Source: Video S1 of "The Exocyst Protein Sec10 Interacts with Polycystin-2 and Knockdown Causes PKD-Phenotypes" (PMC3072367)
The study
The authors reduce Sec10, a component of the exocyst membrane-trafficking complex, in cultured MDCK kidney cells and, with splice-site morpholinos, in zebrafish embryos. They test what this does to cilia and cilia-related processes, and whether Sec10 is linked to polycystin-2, a protein mutated in polycystic kidney disease.

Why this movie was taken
It is the uninjected wild-type control for a live assay of cilia in the pronephros (embryonic kidney); a companion movie shows a sec10 morpholino embryo. One embryo, 2 days post fertilization, lateral view, 60x water-immersion objective on an upright microscope with an EMCCD camera. The image is a single greyscale panel; no fluorescent marker or dye is mentioned for it, and the exact contrast method is not stated. Recorded at 100 frames per second (about 10 ms per frame if no frames were dropped) and saved as an AVI at 16 frames per second, so playback is slowed. The file has 200 frames of 100 by 200 pixels. No scale bar, clock or labels.

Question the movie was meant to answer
Do the cilia in the pronephros of an uninjected embryo move, and if so, where and how?

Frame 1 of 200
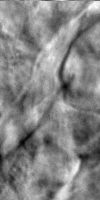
The zebrafish pronephros drives fluid from a midline glomerulus through paired tubules and ducts to the cloaca. In other work, the epithelium mixes single-ciliated cells with multiciliated cells whose cilia gather into bundles along the lumen [PMC3216947]. Dynein-driven bending of motile cilia helps push fluid tailward; one study of 60-hour pronephric ducts measured about 42 beats per second in controls [PMC4393279]. When these cilia fail, fluid can back up and the tubule swell into cysts. Sec10 belongs to the exocyst, which tethers vesicles carrying membrane and proteins to their target membrane, including cargo bound for the cilium, so its loss could affect how cilia are built or how they signal through polycystin-2. This uninjected embryo sets the normal baseline.

Here the tissue appears intact, its contrast coming from unlabelled structure. A pale, gently curving band with thin, roughly parallel edges is probably a stretch of pronephric tubule, and its faint lengthwise texture could include cilia, though no single cilium can be resolved. The sharp dark line alongside is more likely a tissue boundary than a cilium. One frame cannot reveal beating; at about 10 ms per frame, a 42 Hz beat would span only two to three frames, so rapid, repeating local change is the evidence to look for.

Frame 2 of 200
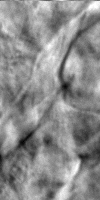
The tubule's interior changes while its walls stay put, as expected if cilia are bending inside a fixed epithelium. Over about 10 ms, the fine lengthwise streaks in the upper part of the pale band are redrawn: narrow dark lines stand out where the texture was smoother. The pale patches farther along the band, beside the lower dark boundary, change even more strongly. The mean squared change is about three times that of surrounding tissue in the upper band and six times in the farther patches, so camera noise alone does not explain either. The band's edges, the dark boundary and the knot hold position, so a twitch, heartbeat or drift of the whole embryo is unlikely to explain it.

If these streaks are bundled cilia, dynein-driven sliding of their microtubule doublets could shift them this quickly, since 10 ms is about two-fifths of a 42 Hz cycle. Moving material in the lumen could look similar. One interval shows neither a repeat nor a direction, so beating remains a possibility.

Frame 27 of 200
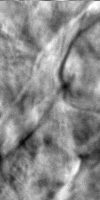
Cilia in the tubule lumen are very probably beating in place. Over about a quarter of a second, the narrow lengthwise lines in the upper part of the band soften and then return as a sharp, nearly parallel pair. One dark line also moves sideways: it lingers for about 70 ms, jumps toward the opposite wall, then reappears nearer the dark boundary. This return to the same stretch supports tethered, bending structures over debris carried through by flow. A short dark streak along the opposite wall also varies, so the motion may not be confined to one bundle.

The pale patches farther along the band change between successive frames about twice as strongly as the upper lumen, and far more than surrounding tissue. Their rapid flicker suggests a second group of beating cilia in the same lumen, though no shaft is resolved there.

The walls, dark boundary and knot stay still by eye, so the force seems to arise inside the lumen. Dynein-driven bending would swing a bundle in and out of focus and alignment, making its lines appear and vanish. About ten cycles of a 42 Hz beat would fit in this interval. The slower sideways shifts need not be the beat itself, because a 100-frame-per-second recording can turn fast components into slow ones.

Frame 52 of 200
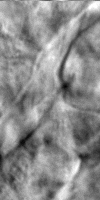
The cilia appear to keep beating in the same stretch of lumen, so this looks like sustained activity and not a single twitch. Over another quarter of a second, the long parallel pair of lines breaks up into shorter dark and pale streaks, which lengthen, fade and reform within the same narrow strip. By the end, a short dark segment lies above a thin pale line. A bending bundle could do this as different parts of its length pass through the focal plane. No streak travels steadily along the tubule, which again favours anchored cilia over drifting material.

The dark streak by the opposite wall stays in place but keeps varying at more than twice the background level, so cilia probably move there too. Farther along, the edge of the upper pale patch nearest the knot alternates between brighter and darker almost every other frame, roughly 45 times per second as sampled. That is close to the rate measured for pronephric cilia in other work [PMC4393279], and points to a second beating group.

The epithelial walls hold still, so the bending is not visibly deforming the tubule. The changes show no clear wave direction, and fluid flow itself is not visible.

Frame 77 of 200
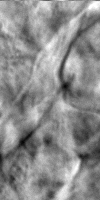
The cilia probably keep beating at the same site, now for roughly three-quarters of a second in all. In the upper lumen, the short broken streaks give way again to longer, fine lines running parallel to the tubule axis, much like the arrangement seen a half-second earlier. Such a return fits an anchored bundle cycling through a limited set of bend positions, and does not fit debris being swept along.

Farther along the band, the two pale patches beside the dark boundary vary too: their edges sharpen, soften and sharpen again without leaving their place. The change between successive frames there is about ten times that of surrounding tissue, and one patch edge again flickers about 45 times per second as sampled. A second group of cilia, out of focus, is the likeliest cause.

The walls, boundary and knot stay fixed by eye, so tissue motion remains an unlikely source. Wave direction cannot be read: a beat this fast is sampled only about twice per cycle, too sparsely to follow a bend along a shaft.

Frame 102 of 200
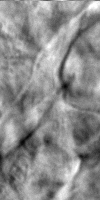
The cilia in the upper lumen probably go on beating, now for about a second, with no sign of pausing. Their fine lengthwise lines strengthen and soften several times in this quarter-second within the same strip, as an anchored bundle would if bending carried it in and out of focus. A small dark fleck beside the opposite wall varies without travelling; it could be a cilium seen partly end-on, but it is too small to identify.

Farther along, the pale patches bordering the dark boundary spread, blur and tighten while the boundary itself holds still. Their frame-to-frame change is about nine times that of surrounding tissue, and both the patch edge near the knot and the paler interior flicker at about 43 to 44 cycles per second as sampled. A second ciliary group, above or below the focal plane, is the best explanation, though no cilium is resolved. The surrounding epithelium shows no matching movement, so a heartbeat or muscle twitch explains the changes poorly. Wave direction remains undetermined.

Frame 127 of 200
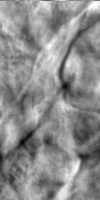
The cilia in the upper lumen probably keep beating, now for about 1.3 seconds. Their lengthwise lines emerge from smoother texture, darken into thin parallel strokes around the middle of this quarter-second, soften, and partly return by the end, all within the same strip. Across the first half of the interval the darkest line also slides sideways toward the dark boundary, without moving down the tubule. That still fits an anchored bundle bending through focus.

Farther along, the two pale patches beside the dark boundary keep changing shape: their edges sharpen, blur and narrow, then regain much of their earlier outline, while the boundary and a neighbouring dark spot hold still. The patch edge nearest the knot alternates about 43 times per second as sampled, a rhythm that surrounding tissue lacks. Rhythmic flicker fixed in one place is hard to explain by drifting fluid or refractile material, so a second group of beating cilia is likely, although no shaft is resolved there. I see no ordered progression between the two regions, so neither coordination nor wave direction can be inferred.

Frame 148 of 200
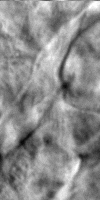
The cilia in the upper lumen probably keep beating, now for nearly 1.5 seconds. Their fine lengthwise lines reorganise within the same narrow strip, with dark strokes sharpening and fading again between frames only 10 to 20 ms apart. That again fits an anchored bundle bending through focus, with no streak travelling along the tubule.

The two pale patches beside the dark boundary change outline only subtly to the eye, yet their frame-to-frame change stays about seven times that of surrounding tissue. Parts of both patches flicker about 43 to 45 times per second as sampled, so the probable second ciliary group is still beating. Fine lengthwise streaks in the pale tissue just beyond the knot change no more than the background, so motion is confined to the lumen.

The walls, boundary and knot remain fixed by eye, so the epithelium is not visibly deforming. About nine cycles of a 42 Hz beat would fit in this interval; wave direction still cannot be read.

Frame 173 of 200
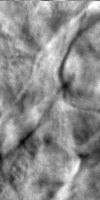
The cilia in the upper lumen probably keep beating, now for about 1.7 seconds without an obvious stop. Their lengthwise strip starts almost smooth, gains a dark stroke within about 20 ms, and then alternates between sharper and fainter strokes through to the end. The strokes reappear between the same walls without travelling down the tubule, as expected of an anchored bundle repeatedly bending through focus.

The upper lumen also shows a slower component, about 6 to 7 cycles per second, on top of the fast change. This need not be the beat itself: at 100 frames per second, overtones of a beat in the mid-forties would be sampled at gradually shifting phases and masquerade as a slow sway.

The pale patches beside the dark boundary remain active, changing between frames almost eight times as strongly as surrounding tissue; the edge nearest the knot flickers about 45 times per second. The streaks beyond the knot stay at background level. Cilia therefore probably beat at two sites in the lumen, while the epithelial walls remain still by eye.

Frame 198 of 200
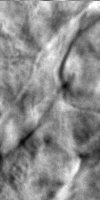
The cilia in the upper lumen probably beat through to the end of this nearly two-second recording. Fine dark and pale strokes along the tubule axis sharpen and fade repeatedly within the same strip, again as expected of an anchored bundle bending through focus.

Farther along, the larger pale patch beside the dark boundary narrows briefly about 120 ms into the interval, with a small pale fleck at its side, then broadens again while the boundary stays put. The neighbouring patch edge alternates about 45 times per second as sampled, its clearest rhythm so far. A second ciliary group out of focus is therefore likely, though no shaft is resolved.

For this wild-type embryo, the evidence favours sustained ciliary motion at two sites within a still epithelium. The patch-edge rhythm is close to the 42 beats per second measured in control pronephric ducts in other work [PMC4393279], but it sits near the sampling limit, so a true rate of about 55 could look the same. Wave direction and fluid flow remain unmeasured, and this control alone cannot show what Sec10 contributes.

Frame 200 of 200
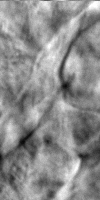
The cilia probably keep moving through these last 20 ms, close to one cycle of a 42 Hz beat. The fine lengthwise strokes in the upper lumen shift slightly in contrast from one moment to the next while the walls, dark boundary and knot hold still. The change is smaller than in most earlier intervals but still more than twice that of surrounding tissue, as cilia caught partway through a bend would produce.

The pale patches beside the dark boundary redistribute their brightness without leaving their places, about six to seven times more strongly than the background, so the probable second ciliary group is active too. Although these moments are consecutive, three of them are too few to give a beat rate, and no bend can be followed along a shaft to give wave direction. The recording ends with no visible sign that the probable ciliary activity has stopped.

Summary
The zebrafish pronephros carries fluid from the glomerulus to the cloaca through epithelial tubes. Other work shows that dynein-driven cilia in the lumen, single or bundled [PMC3216947], help push this fluid tailward, beating about 42 times per second in 60-hour control ducts [PMC4393279]. Exocyst proteins such as Sec10 help deliver membrane cargo, including cargo needed by cilia; this uninjected embryo has them intact.

In the probable tubule, fine lengthwise lines in the upper lumen changed within 10 ms (frames 1–2), formed a sharp parallel pair by about 0.26 s (frame 27), and broke into short streaks by about 0.5 s (frame 52). Similar lines returned by 0.76 s (frame 77), then faded and reappeared through 1.98 s (frame 198), always in the same strip. A second site, the pale patches farther along beside the dark boundary, changed even more strongly from the first frames to the last. Fast motion was confined to the lumen: the mean squared frame-to-frame change was usually three to five times that of surrounding tissue in the upper lumen and six to ten times in the farther patches, with a weaker link beside the knot. Anchored cilia bending through focus would explain this best. Tissue outside pulsed by less than a fifth of a pixel, about three times per second, probably from the heartbeat; that is too small and too slow to explain the lumen's motion. Neither site paused.

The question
The movie answers this largely. Cilia very probably move, at two sites along the lumen, by bending repeatedly in place. Frames 1, 27, 52, 77, 173 and 198 show this for the upper lumen, and the frame-by-frame flicker of the pale patches shows it farther along. The patch edge nearest the knot alternates about 43–45 times per second as sampled, in both halves of the recording. This is close to the published rate, but 100 frames per second samples such a beat barely twice per cycle, so a true rate near 55 could look the same. The upper lumen mixes fast change with a slow component of about 3–7 Hz, which may be aliased overtones of a fast beat or a real sway. No single shaft can be followed from base to tip, so waveform and wave direction remain unknown. Fluid flow is not visible. The companion morphant movie also shows fast motion confined to a lumen-like band, so reduced Sec10 does not abolish motility there; one recording of each cannot compare its quality.

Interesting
1. The moving lines stay nearly parallel to the tubule axis and shift mostly sideways. The cilia may lie along the lumen and not stand upright across it, perhaps as bundles from multiciliated cells. Confidence is moderate for the alignment, low for the cell type. Label axonemes with Arl13b-GFP, mark multiciliated cells, and image at higher speed.

2. The two sites differ in rhythm: the farther patches flicker mainly near 43–45 Hz, while the upper lumen is dominated by slow components. Separate bundles may beat at different rates, or the same fast beat may be sampled differently. Confidence is high that both sites are active, low for a true difference in rate. Record at 400 frames per second or more and compare the spectra.

3. The walls show no deformation matching the fast ciliary motion; only the faint, slow pulse reaches them. The epithelium may be stiff enough, or the ciliary forces small enough, to keep its shape steady. Confidence is high for the stillness at this resolution, low for the cause. Track membrane-labelled walls and injected tracer together, before and after blocking ciliary motility.

